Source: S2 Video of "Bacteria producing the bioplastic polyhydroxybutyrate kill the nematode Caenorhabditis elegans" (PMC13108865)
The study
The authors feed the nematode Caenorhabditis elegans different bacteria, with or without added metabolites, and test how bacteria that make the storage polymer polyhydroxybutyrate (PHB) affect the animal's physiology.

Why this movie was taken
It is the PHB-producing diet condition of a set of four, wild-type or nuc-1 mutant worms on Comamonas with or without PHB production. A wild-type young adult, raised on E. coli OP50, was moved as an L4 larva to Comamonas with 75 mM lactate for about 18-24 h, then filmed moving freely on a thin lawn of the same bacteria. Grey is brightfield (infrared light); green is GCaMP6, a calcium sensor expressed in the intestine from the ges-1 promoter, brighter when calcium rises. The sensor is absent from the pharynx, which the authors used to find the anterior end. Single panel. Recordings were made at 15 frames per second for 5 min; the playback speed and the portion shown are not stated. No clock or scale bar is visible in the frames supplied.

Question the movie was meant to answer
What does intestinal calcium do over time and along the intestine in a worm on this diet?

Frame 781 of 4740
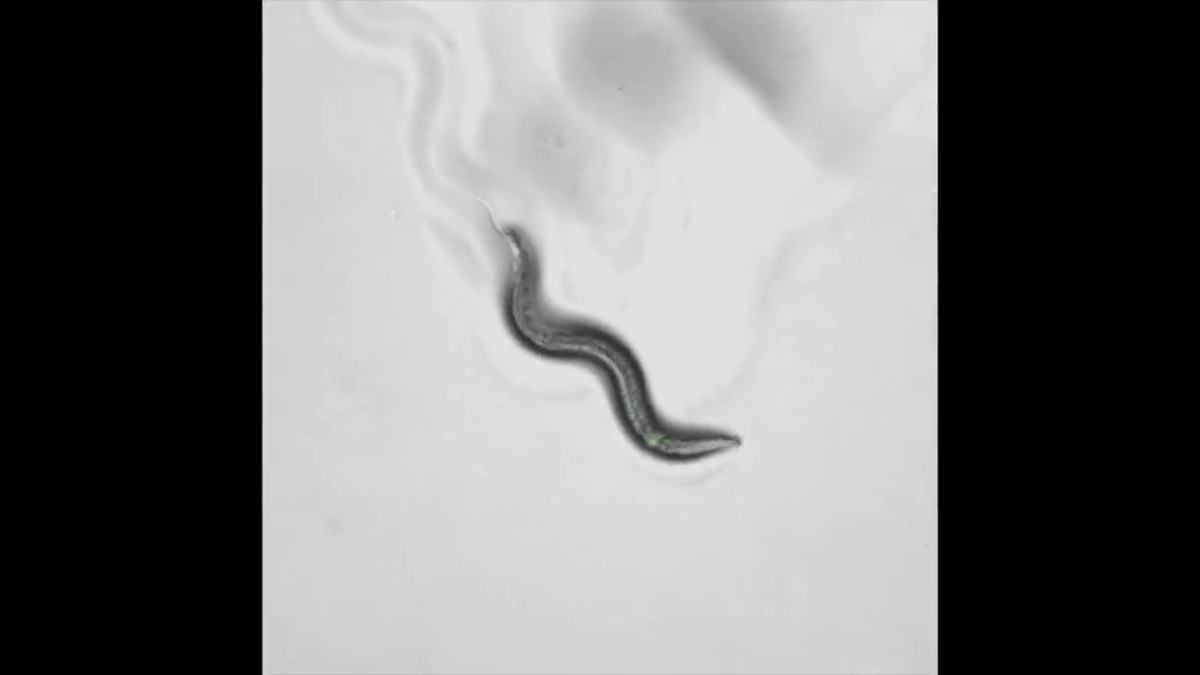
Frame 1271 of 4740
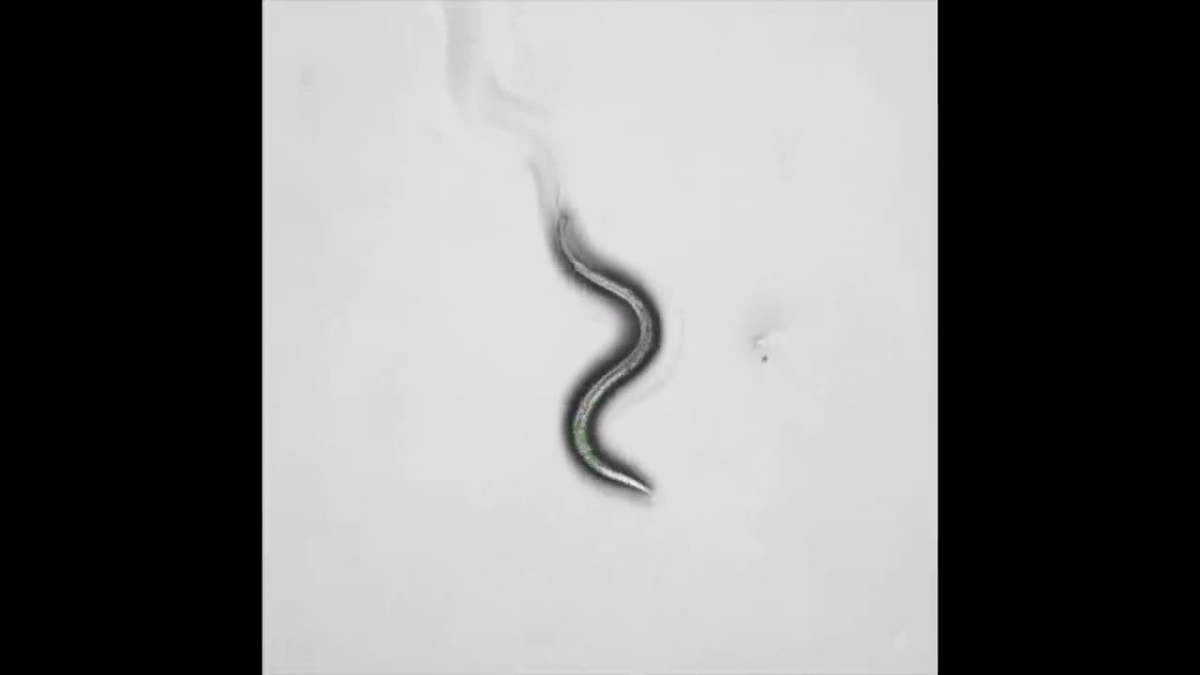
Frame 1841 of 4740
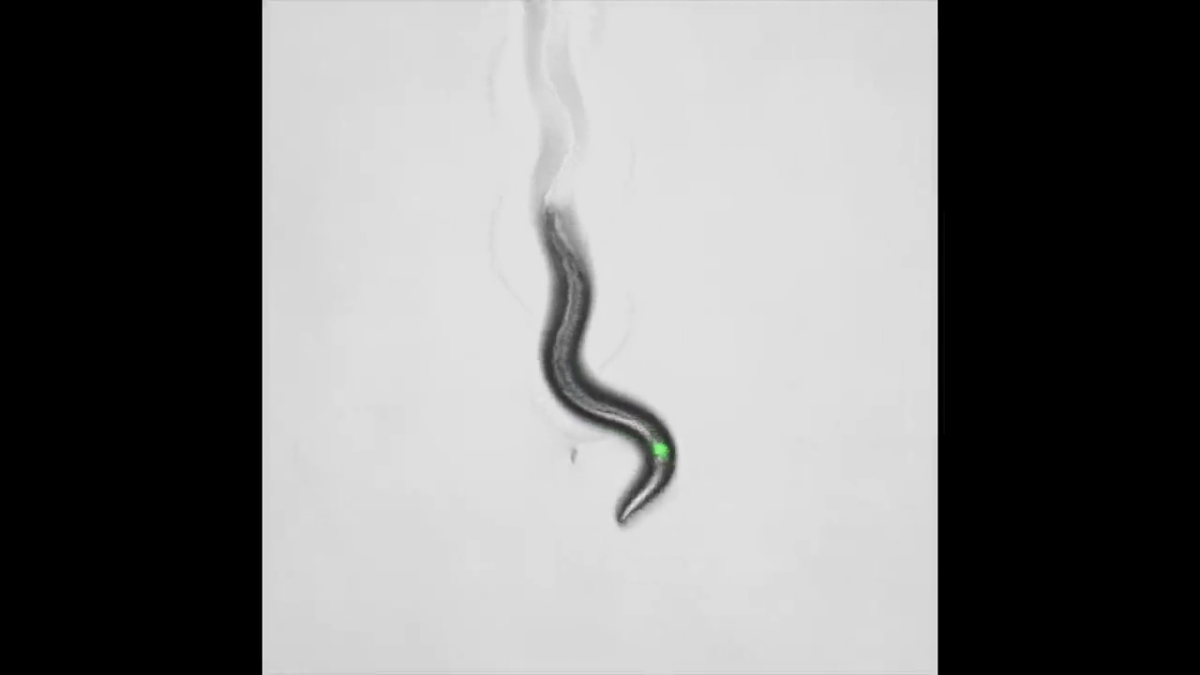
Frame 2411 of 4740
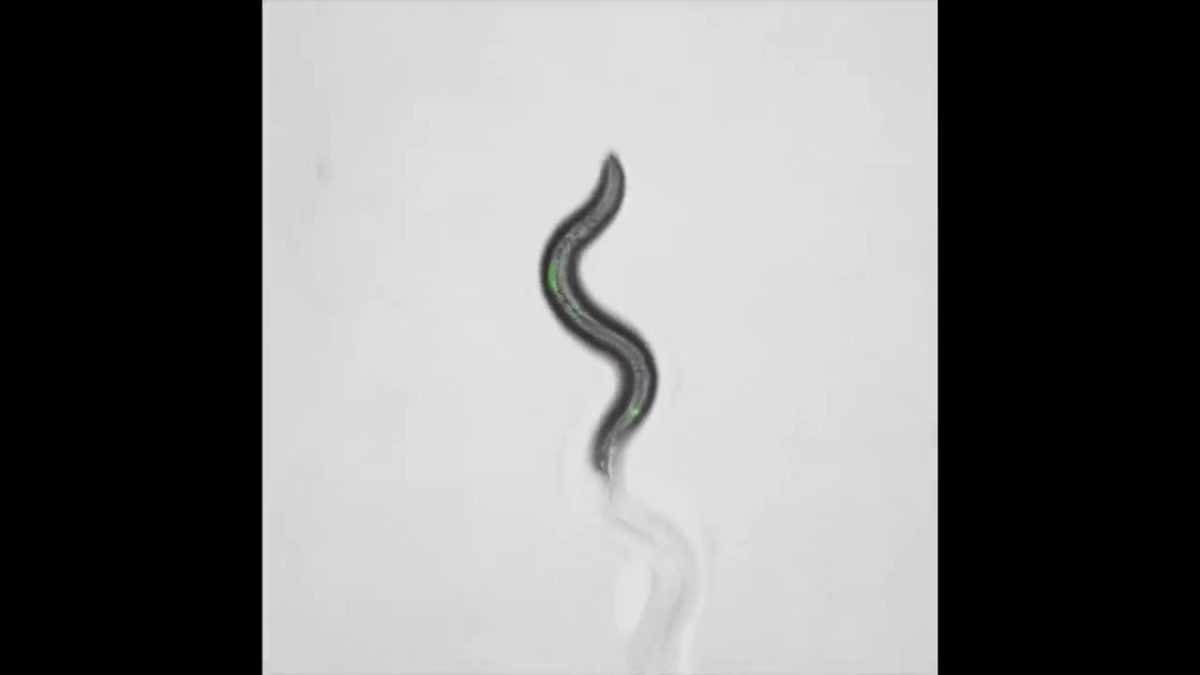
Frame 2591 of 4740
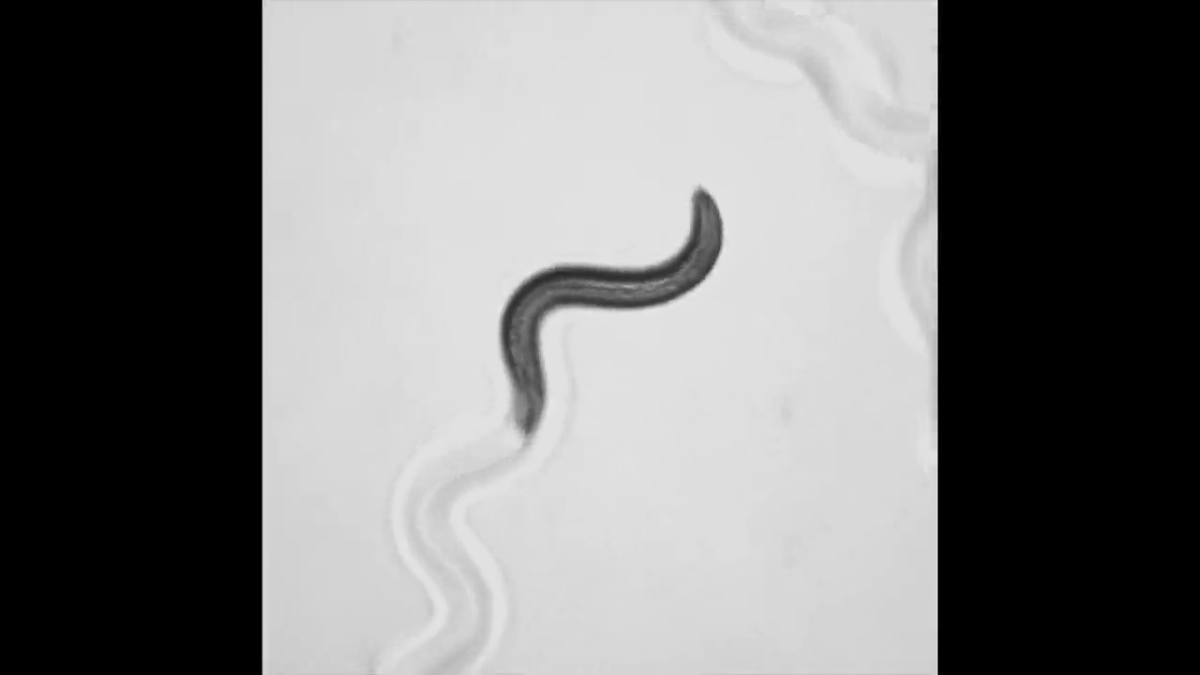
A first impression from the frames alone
The rhythm speeds up progressively, from 54 s to 24 s between full transients. Seen: steep rises at 505, 1313, 1945, 2665, 3201, 3689, 4137 and 4497 give intervals of about 54, 42, 48, 36, 33, 30 and 24 s at 15 frames per second. Every interval from the fourth onward is shorter than the one before. Established: the defecation rhythm of an undisturbed feeding worm is normally regular, near 45-50 s. Inference: this drift suggests a slow change in excitability, such as rising IP3 or store loading, rather than random jitter. The acceleration largely coincides with posterior leadership, so both may share one cause. Excitation light or warming during filming is a serious alternative, although the notes record steadier intervals in a companion film.

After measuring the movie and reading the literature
Gut calcium rhythm speeds up during filming
In this worm fed PHB-making bacteria the gut's calcium pulses came closer together over five minutes, from about 54 to 24 seconds apart; 4 of the 9 worms on this diet with enough pulses to measure sped up clearly, against 0 of 20 on the plain diet.

A worm's intestine normally fires a calcium wave about every 50 s and this drives defecation. The first reader said that the beat of this PHB-fed worm speeds up. In this worm it does.

Eight large waves stand out in the summed green signal. The title card gives 4x playback and 4500 content frames cover the 300 s recording. Intervals are 54.3, 41.7, 48.7, 35.5, 32.3, 29.8 and 23.7 s (rho -0.96, exact p=0.0014). The authors' arrowheads for the matching trace agree within about a second.

Does it extend beyond one animal? Only partly. Two tests could not be run: scoring without blue light, and a full trend test on S1 Data. From figure arrowheads, 9 of 24 PHB-fed wild-type worms had enough waves. Four of 9 shorten clearly, against 0 of 20 untreated (p=0.005; 3 of 8, p=0.017 without this worm). A rank test over all nine, using every arrowhead, gives p=0.004, and 0.026 without this worm. Against this: the slope test on every arrowhead gives p=0.10; without this worm and a second one the full-length-wave trend falls to p=0.053 (rank) or 0.12 (slope); two of nine lengthen; and counts do not separate from worms on PHB-deficient bacteria with lactate (0 of 8, p=0.08) or nuc-1 worms with lactate (1 of 7, p=0.31). The need for PHB is therefore suggested, not shown.

Light or warming alone is unlikely, since worms under the same protocol do not shorten clearly on the plain diet. A light effect in PHB-damaged worms stays open.

The claimed tie to posterior leadership is weak. The front leads waves 1-3 and the back clearly leads only waves 5 and 8. Posterior glow jumps after the first short interval, and other PHB-fed worms show strong local glow with few waves. IP3, store loading and other mechanisms are untested.

The source paper plots this worm (Figs 6B, 6C, S4) and calls the rhythm 'highly irregular', without stating a direction. Fast cycles in flr-1 mutants and irregular, compensating cycles after TRPM knock-down are known (PMC2409367). What is left as new is a directional shortening within minutes in a minority of PHB-fed worms. I found no report of it in a limited search.

Conclusion: real in this worm, plotted but unremarked; a tentative pattern in a minority of others.

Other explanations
1) Undirected irregularity, this worm being a chosen extreme: about 27%. For: wide variability, group result partly carried by two worms, 2 of 9 lengthen. Against: p=0.0014 here; 4 of 9 versus 0 of 20.
2) Light sensitivity made worse by the PHB diet: about 17%. For: blue light is reported to reset this clock (PMC4657007); all worms were under 470 nm light. Not testable here.
3) Light or warming alone: about 4%. Against: 0 of 20 untreated and 0 of 8 phaC + lactate worms under the same protocol shorten clearly. Temperature was not measured.
4) Artefact of frame rate, counting or threshold: under 2%. The paper's own peaks match.
5) Mechanical resetting by coiling and reversal: can affect only the last interval, since coiling starts near frame 4340.

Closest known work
Nearest: PMC13108865 (source, opened) plots this worm and reports irregular, ectopic calcium events. Left as new: the direction, in 4 of 9 measurable worms.
PMC2409367 (opened): gon-2;gtl-1 RNAi raises variability without changing the mean, with long and short cycles compensating; flr-1 has a mean of 18 s. Same: irregular or fast cycles. Differs: genetic, compensating and not drifting.
PMC9374441 (opened): cites cycles under 30 s in flr-1 and shorter period with ITR-1 overexpression. Differs: mutants, no drift in passages read.
PMC4657007 (opened): touch, vibration and blue light reset the clock. Differs: single resets.
PMC5736584 (search abstract only): period depends on membrane potential in Heterorhabditis.

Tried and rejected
One frame time for all movies: rejected, S1 and S3 hold half the frames. Small anterior bumps (frames about 980, 1730, 2450) as cycles: rejected, they stay local. Posterior glow as sole driver: p=0.09, shortening starts first, and other PHB worms have glow without fast waves. Slope test on all arrowheads: p=0.10. Removing this worm and worm 3: p=0.053 (rank), 0.12 (slope). PHB versus nuc-1 + lactate or phaC + lactate on counts: not significant. Defecation contraction: body length drops about 4-7% in the first 2 s after wave onsets, but pose and focus confound it; expulsion not scored.

